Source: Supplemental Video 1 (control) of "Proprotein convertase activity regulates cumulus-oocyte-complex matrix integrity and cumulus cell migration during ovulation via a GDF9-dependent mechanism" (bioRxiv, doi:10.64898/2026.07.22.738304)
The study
The authors collect cumulus-oocyte complexes (an oocyte surrounded by cumulus cells) from hormone-primed CD-1 mice, mature them in vitro with or without a drug that inhibits proprotein convertases, and test what these enzymes do in cumulus cells around the time of ovulation.

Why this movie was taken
It is the untreated reference for the inhibitor movies. The file name says control; in the paper this means DMSO vehicle (1/2000), although no label in the frames says so. Intact complexes are in maturation medium with serum and EGF. Imaging is label-free brightfield in an EmbryoScope+ time-lapse incubator (red LED); there are no fluorescent markers. The 16 panels are separate microwells (Well 1 to Well 16), one complex per well; the bright ring is taken to be the well edge. The printed clock runs from 0.1 h to about 15.8 h over 81 frames, about 12 min apart (the methods state 10 min). No scale bar.

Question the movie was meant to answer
How do the cumulus cells and the overall size and shape of each complex behave during culture without inhibitor, when does any change happen, and how much do wells differ?

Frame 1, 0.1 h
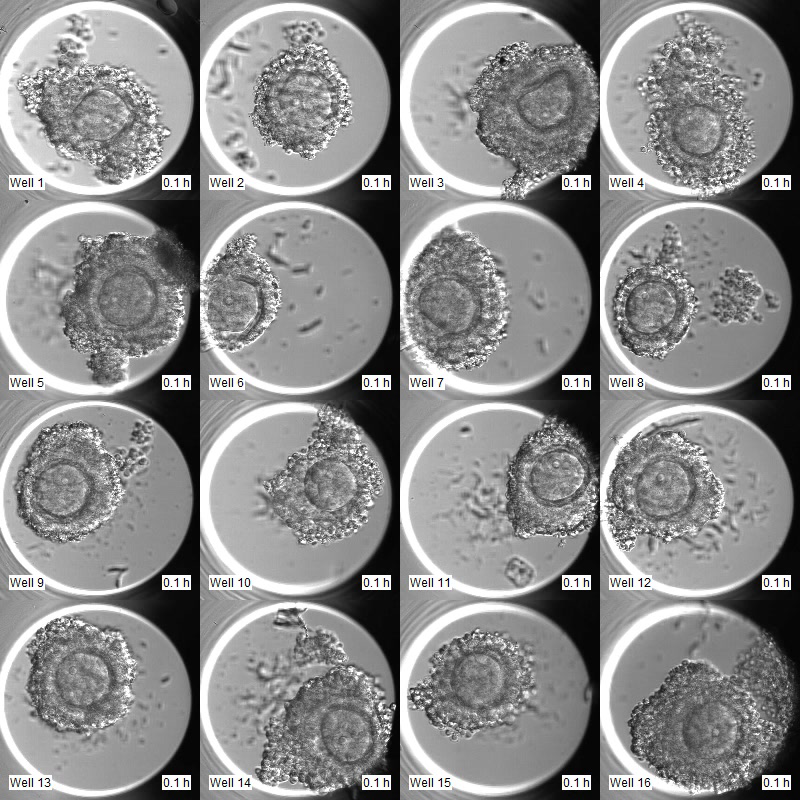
Each well holds one cumulus-oocyte complex: an oocyte in its zona pellucida, wrapped in layers of somatic cumulus cells. From other work, cumulus cells reach the oocyte through zona-crossing projections with gap junctions, and supply cGMP that helps hold meiosis arrested. At ovulation, EGF-like signals activate cumulus EGFR and ERK, closing this coupling and inducing *Has2*, *Ptgs2*, *Tnfaip6* and *Ptx3*. The cells then secrete hyaluronan, which TNFAIP6 crosslinks with heavy chains of serum inter-α-inhibitor, and oocyte GDF9 and BMP15 enable the response. The swelling matrix pushes the cells apart: cumulus expansion. Here EGF and serum supply the trigger and the heavy chains. Proprotein convertases activate many secreted and membrane precursors, so this control sets the normal course for the inhibitor movies.

At 0.1 h the complexes are still compact. Cumulus cells pack tightly against the zona, with little matrix space between them, as expected before new transcription and secretion could act. Several oocytes, most clearly those in Wells 6, 11 and 12, show one small round body roughly a sixth of the oocyte's width. That is too small for the whole germinal vesicle and is most likely its nucleolus, so these oocytes are probably still arrested in prophase I; overlying cells hide the nucleus in others. Starting cumulus mass already differs, from thin coats in Wells 2 and 8 to thick ones in Wells 3 and 16, and detached clumps accompany some. Several complexes lie against the well edge, so later size will be partly hidden.

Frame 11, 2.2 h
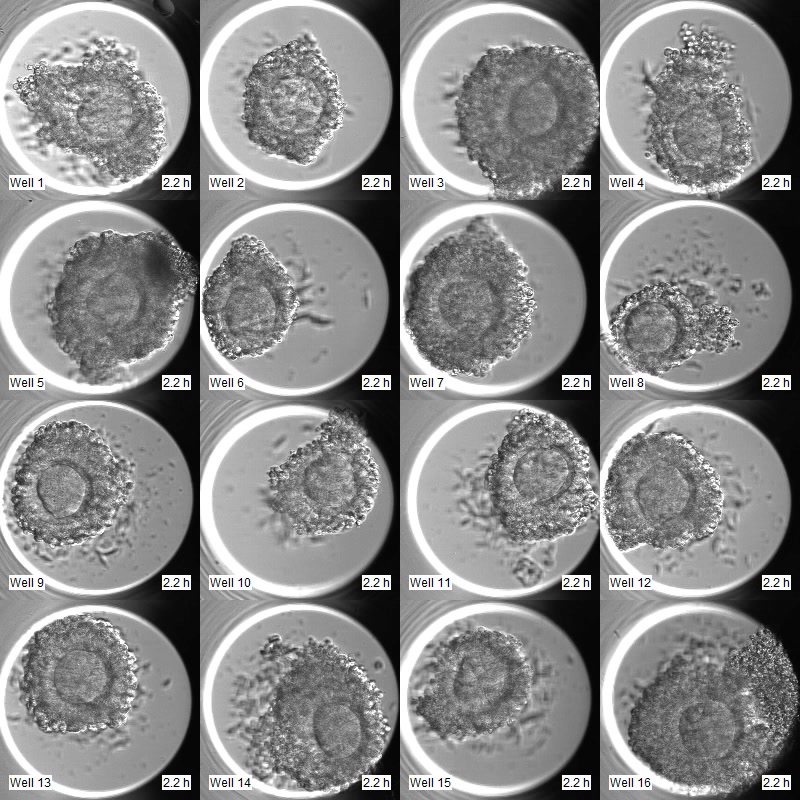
The oocytes appear to resume meiosis while their cumulus coats are still compact. The nucleolus remains visible at 0.7 h in Wells 9 and 12 and at 1.1 h in Wells 11 and 13, then disappears, and none can be found in any well after about 1.5 h. Overlying cells or focus could hide one nucleolus, but loss across wells fits germinal vesicle breakdown; denuded mouse oocytes in the same type of incubator do this at about 0.9 h [PMC9562117].

The cumulus cells have not begun to expand and appear instead to be drawing together. The separate clump in Well 8 comes into contact by about 1 h and stays attached, Well 14's outlying cells merge into its coat, and Well 5's trailing lobe shortens into a rounder outline. Re-adhesion and actomyosin contraction of cells disturbed by collection could probably do this, though settling and rolling could also bring pieces together. Wells 6 and 7 look larger mainly because their complexes have moved into view.

Beyond the coats in Wells 6, 9 and 12, elongated out-of-focus bodies already shift and change shape, probably loose cumulus cells on the well floor, although drifting debris is possible.

The delay in expansion fits the need to transcribe *Has2* and build up matrix. Wells vary, with Well 4 keeping a long lobe.

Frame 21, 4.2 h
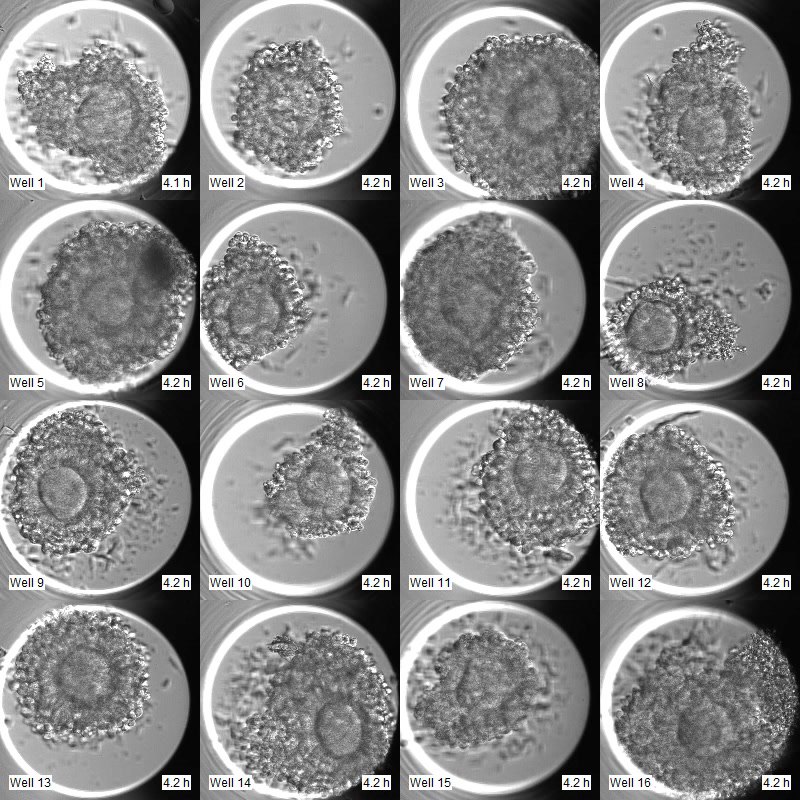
Cumulus cells are beginning to loosen and move apart, the first sign of expansion. From about 3 h, cells at the rim of many coats round up and become individually distinct, giving Wells 2, 6, 11 and 13 a beaded edge, and the texture inside becomes coarser. These coats also widen, as do those of Wells 3, 5, 9 and 12. Well 2 fills out its angular outline into a broader, rounder one. The change is gradual.

Cumulus cells are probably weakening their contacts while the first hyaluronan accumulates between them, although settling and flattening could add some width. The clearest separation is at the outer edge, consistent with other work in which expansion starts in the outer layers and moves inward.

Response varies: Wells 1, 4, 8, 10 and 15 change little in overall size, and Wells 4 and 8 keep their side lobes. The oocyte outline fades in Wells 2 and 13, probably through overlying cells or focus, so progress through meiosis I cannot be followed there.

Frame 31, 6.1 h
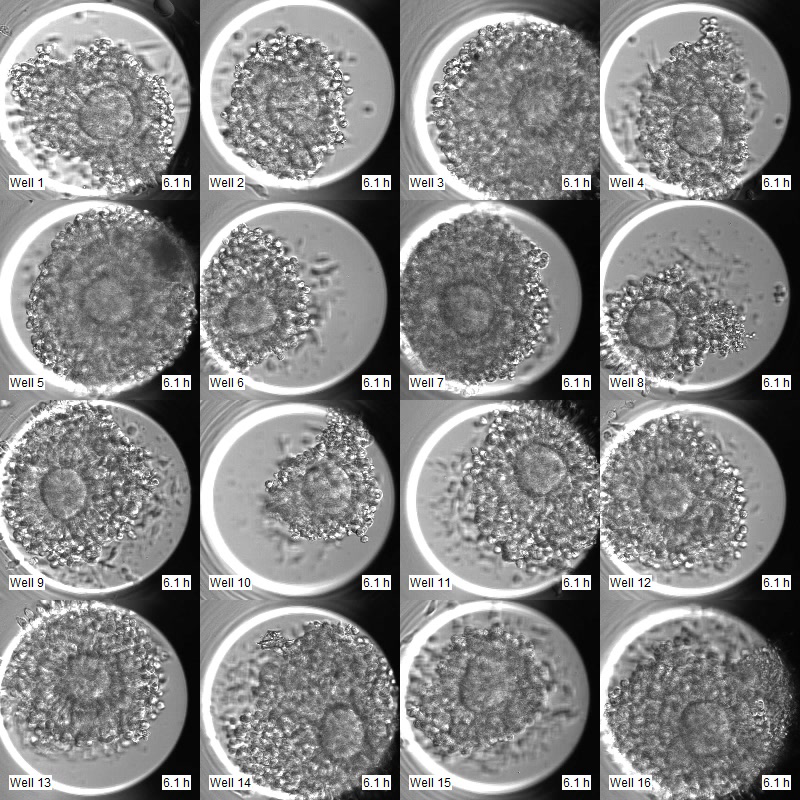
Expansion is now under way in most wells and has spread from the rim into the coat. Cumulus cells stand apart as separate rounded bodies through much of the coat in Wells 6, 9, 11 and 13, and the outer border advances steadily, most clearly in Wells 9 and 13. Well 1, which lagged before, also loosens and widens. Separation with outward movement fits hyaluronan matrix swelling between the cells better than settling alone, though the matrix itself is invisible here.

In Wells 9 and 13 the inner cells line up in radial rows around the oocyte. Probably the innermost cells stay anchored at the zona while matrix pushes their neighbours outward.

Wells still differ. Well 10 barely enlarges, and the dense Wells 3, 5 and 7 loosen mainly at the rim. Well 4's lobe narrows as the coat at its base broadens. The fine-grained side clumps in Wells 8 and 16 stay compact; they may be damaged or mural granulosa cells, or lie too far from oocyte factors. The oocytes show no readable meiotic landmark in this interval.

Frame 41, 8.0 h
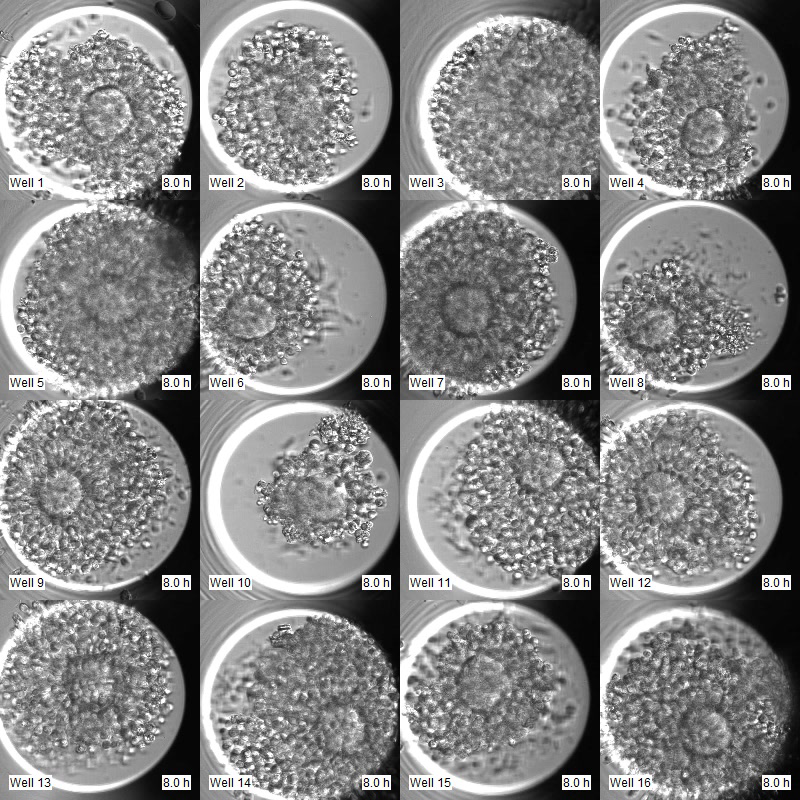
Expansion now reaches deep into most coats. Cumulus cells separate through much of the thickness in Wells 1, 9, 11, 12 and 14, and Wells 3, 7 and 16, loose mainly at the rim before, turn coarsely granular further in. The borders advance gradually and only modestly, so much of the change is looser packing within the coat. Continued hyaluronan secretion and crosslinking probably drive this, with inner layers following outer ones.

The swelling also evens out shape: Well 1's notch fills, and Well 4's coat broadens into the base of its lobe. Well 16's fine-grained clump becomes harder to tell from the coat, probably overgrown or covered by spreading cells, while Well 8's remains recognisable.

Well 10 differs. Its cells gather into knobbly clusters with gaps between them, and its side clump rounds up, with little overall enlargement. Cells are probably detaching without enough matrix to spread them evenly, although damage is possible. Well 15 loosens but still lags in size. Oocyte outlines stay round where they can be seen, as in Well 1, and no polar body is resolved.

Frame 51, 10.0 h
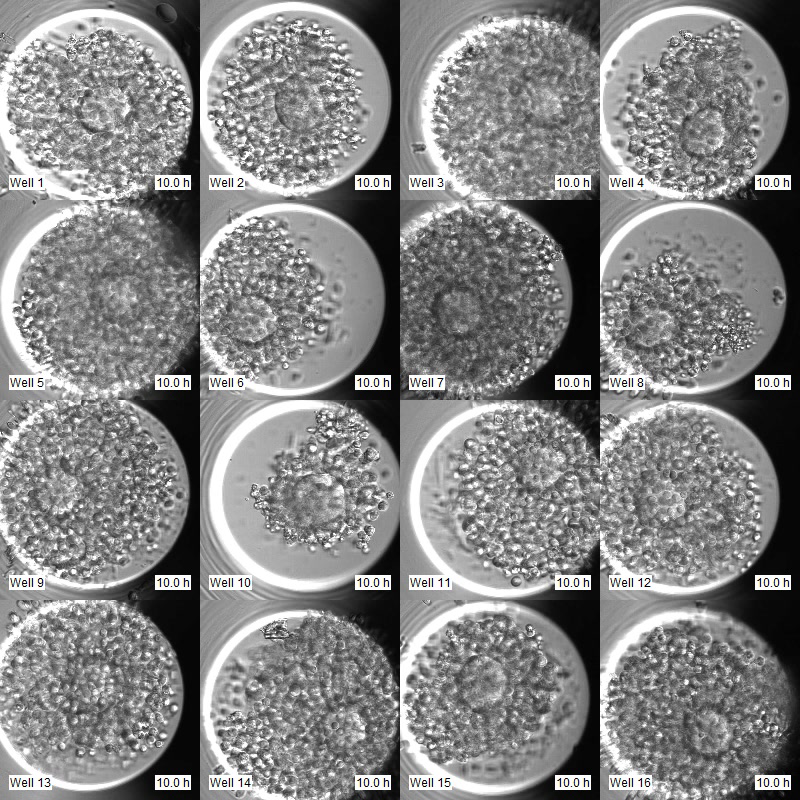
Expansion continues, but mostly as cumulus cells loosening within the coats, while the outer borders creep outward only slightly. Cells in Wells 1, 2, 11 and 14 become more distinct, and Well 7's dense interior turns coarsely granular right up to the oocyte. The radial rows around the oocytes in Wells 9 and 13 give way to a more scattered arrangement. Innermost cells are probably losing their zona anchorage as matrix builds between them, although overlying cells or focus could hide the rows.

The oocyte in Well 1 changes abruptly: between about 8.4 and 8.6 h it flattens on one side, from nearly round to oval, while the surrounding coat hardly changes. Well 7's oocyte loses its round outline on one side at about 8.4 h. Both probably extrude the first polar body, which denuded mouse oocytes do at about 8.8 h [PMC9562117], although no polar body is resolved and a slight turn of the oocyte is possible.

The slow border advance may mean hyaluronan synthesis is levelling off, but Wells 1, 7, 9 and 12 now lie close to the well wall, so confinement could also limit them.

Well 15 catches up, its coat broadening into free space. Well 10's rounded side clump breaks up into separate cells and its oocyte becomes clearer, yet the main coat stays thin and uneven. This could be late, weak expansion or simple dispersal. Well 8's side clump also loosens slightly, so it is not inert.

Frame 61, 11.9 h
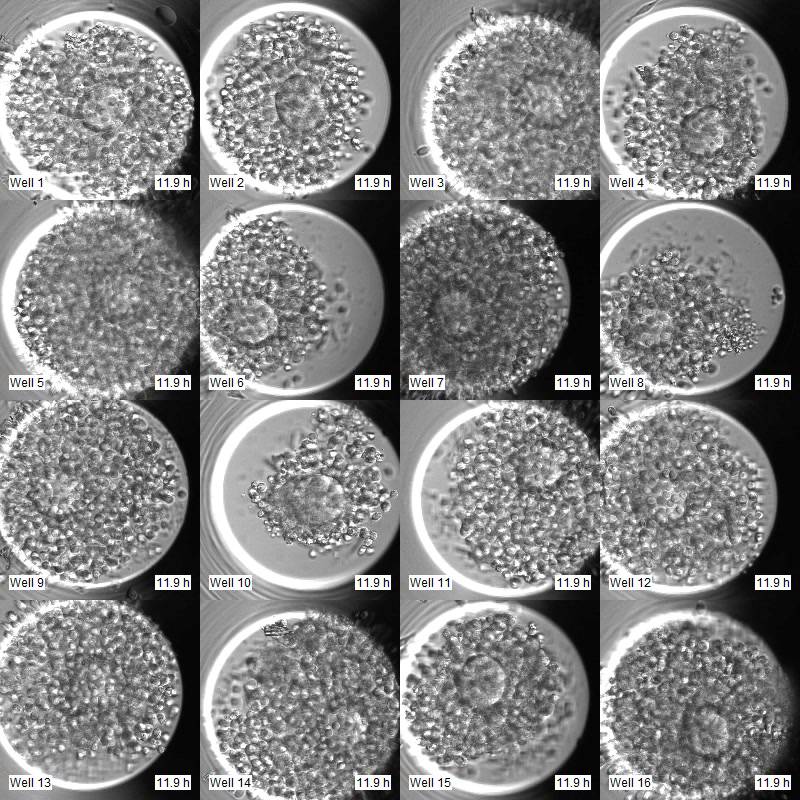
Expansion is approaching a plateau in most wells. Cumulus borders gain little even in Wells 2, 6 and 11, which have free space, so confinement alone cannot explain the slowdown. Matrix build-up is probably slowing; in other mouse complexes cultured in this type of incubator, border velocity rises over the first 8 h and then falls [PMC9562117]. The cells stay spread without drawing back together, so the matrix appears to be holding.

Well 10 changes most: its knobbly clusters loosen into more separate rounded cells, which spread modestly around the oocyte. This favours a late, weak expansion over simple dispersal, though the thin coat leaves both possible. Well 15 also loosens and edges outward.

Beyond the borders of Wells 6 and 8, elongated, out-of-focus bodies keep changing shape, as similar bodies have done since the first hours of culture. They are probably cumulus cells that have attached to the well floor and are crawling; cumulus cells become migratory around ovulation in other work [PMC10652338]. Since this movement began before expansion, it is separate from the matrix-driven advance. No polar body can be resolved.

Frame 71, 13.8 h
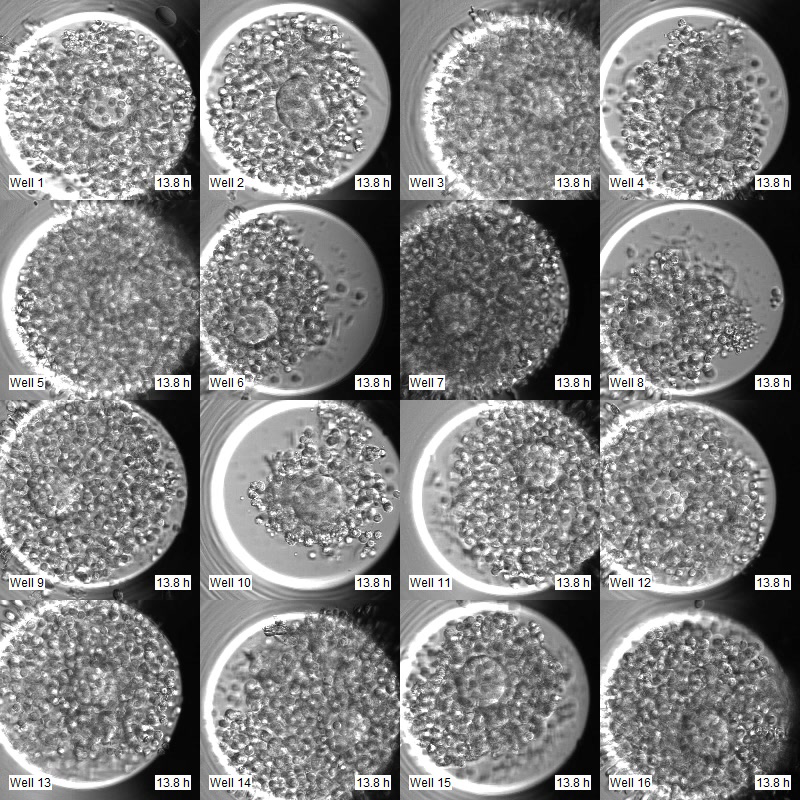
The expanded coats hold a plateau. Cumulus borders stay nearly fixed in most wells, including Wells 2, 6 and 11 where space remains, and the cells neither draw together nor disperse. The crosslinked matrix is therefore probably stable, with little net hyaluronan being added. Cells still rearrange locally inside the coats, so the oocyte outline fades in Well 16 and sharpens in Well 4, most likely as cells shift over it or focus changes.

Well 10 remains the exception: its cells separate further and open wider gaps around the oocyte, while fine granular material appears along one edge of the coat. With such an uneven coat, matrix swelling, poor retention of cells and some cell damage all remain possible. Well 4's coat evens out along one flank, but its lobe persists.

Beyond the border in Well 6, rounded and elongated cells keep shifting, one moving outward while the coat stays put. This supports crawling on the well floor, separate from expansion. Similar blurred bodies lie beyond Well 15's coat. No polar body can be resolved in the oocytes.

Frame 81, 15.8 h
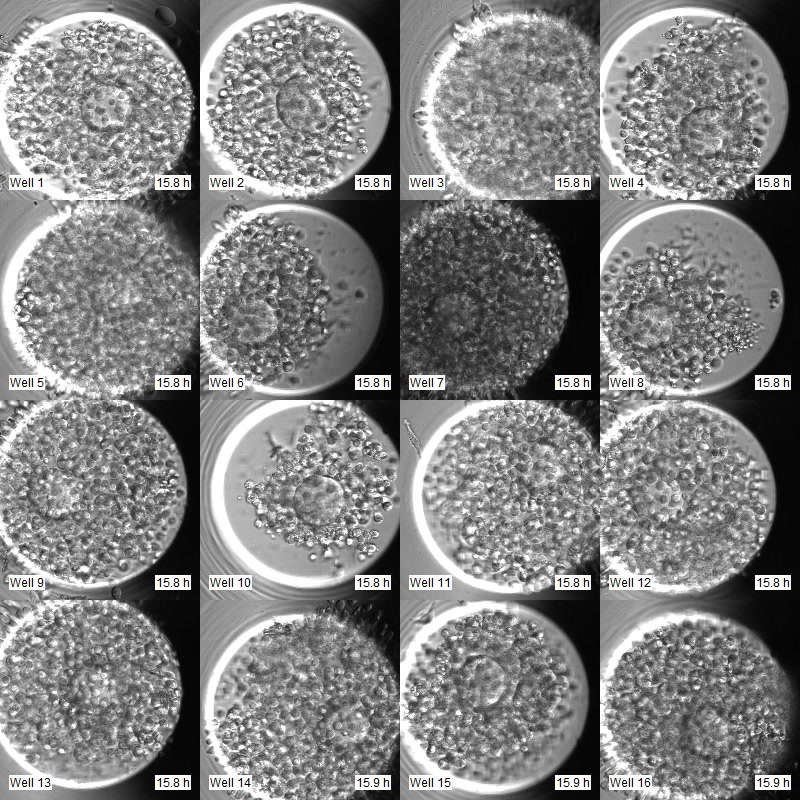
The expanded coats hold their plateau to the end of the recording. Cumulus borders barely move in most wells, so the matrix probably remains crosslinked, with little net loss or synthesis. Well 11 is an exception: its remaining gap near the well wall fills with mostly out-of-focus cells, through slight further swelling, flattening or outward-moving cells.

Cell motility is now clearer than expansion. Beside Well 10's coat, a cell takes on a branched shape that it extends and retracts from about 14 h; in Well 6, cells at the border extend and change processes while the coat stays put; and in Well 11 a slender body appears just outside the well's bright edge at about 14.6 h and lengthens away from the coat, probably a cell climbing over the rim. This strengthens the case for attached, crawling cumulus cells.

Well 10's cells shift off one side of the oocyte, exposing a sharper round border, but its coat remains sparse. Well 4's lobe also loosens, while Well 8's side clump persists.

Overall, compact coats loosened from about 3 h, advanced mainly between 4 and 10 h and then held, with differing timing and extent. No polar body can be resolved at the end.

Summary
A cumulus-oocyte complex expands when EGF signalling makes cumulus cells loosen their contacts and secrete hyaluronan. In other work, TNFAIP6 crosslinks this with serum-derived heavy chains, with support from oocyte factors, and the swelling matrix separates the cells. The matrix is invisible here, so its role is inferred from cell movement.

At 0.1 h cumulus cells packed tightly around each oocyte, and several oocytes still showed a nucleolus. No nucleolus could be found after about 1.5 h, so meiosis probably resumed before expansion began. Until about 3 h the cumulus cells appeared to draw together, taking in loose clumps. By 4.2 h rim cells had rounded up and many coats had widened. Separation then spread inward, and by 8.0 h most coats were loose through much of their depth. Borders made most of their advance between about 4 and 10 h, and most coats then held their size to 15.8 h without collapsing or dispersing, so the matrix was probably stable. At about 8.4–8.6 h the oocytes in Wells 1 and 7 flattened abruptly on one side, probably as the first polar body formed, though none was resolved. Well 10 was the exception: its cells clustered, then loosened late into a sparse coat.

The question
The movie answers clearly how cumulus cells behave and roughly when, but only partly how large complexes become. Without inhibitor, cells gather, loosen from about 3 h, separate through the coat by 8.0 h and slow to a plateau by 10–12 h (compare 0.1, 4.2, 8.0, 11.9 and 15.8 h). Most outlines become larger, rounder and smoother. Wells differ in starting mass, onset and extent: Wells 9 and 13 expand early, Well 15 lags, Well 10 stays sparse, and Wells 4 and 8 keep lobes. Final size is uncertain because many complexes reach the well wall or leave the view. The movie alone cannot show which steps need proprotein convertases; in the parallel inhibitor movie coats look similarly loose at 7.8 h but most are far more dispersed by 15.6 h, so the late plateau is the useful reference.

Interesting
1. Cumulus cells draw together before expanding: Well 8's clump joins by about 1 h, and Well 5's lobe is absorbed by 4.2 h. Contraction and re-adhesion could restore coupling after collection. Confidence is moderate for the gathering and low for the cause, since settling could contribute. Blebbistatin or cadherin-blocking antibody, with three-dimensional imaging, would test it.

2. Inner cumulus cells form radial rows around 6–8 h in Wells 9 and 13, then scatter by about 10–12 h. Zona anchorage may outlast outer cell contacts. Confidence is moderate for the rows and low for anchorage. Membrane-labelled cells and actin-marked transzonal projections, imaged by confocal microscopy, would show whether rows end as projections retract.

3. Elongated bodies beyond the coats change shape from the first hours, as in Wells 6 and 9, and late ones look clearly cell-like, as in Well 10's branched cell and the one outside Well 11's rim after 14 h. Some cumulus cells may crawl on the well surface independently of the matrix. Confidence is moderate, as many are out of focus. Tracking nuclei at shorter intervals on adhesive and non-adhesive floors, with and without convertase inhibitor, would separate crawling from drift.

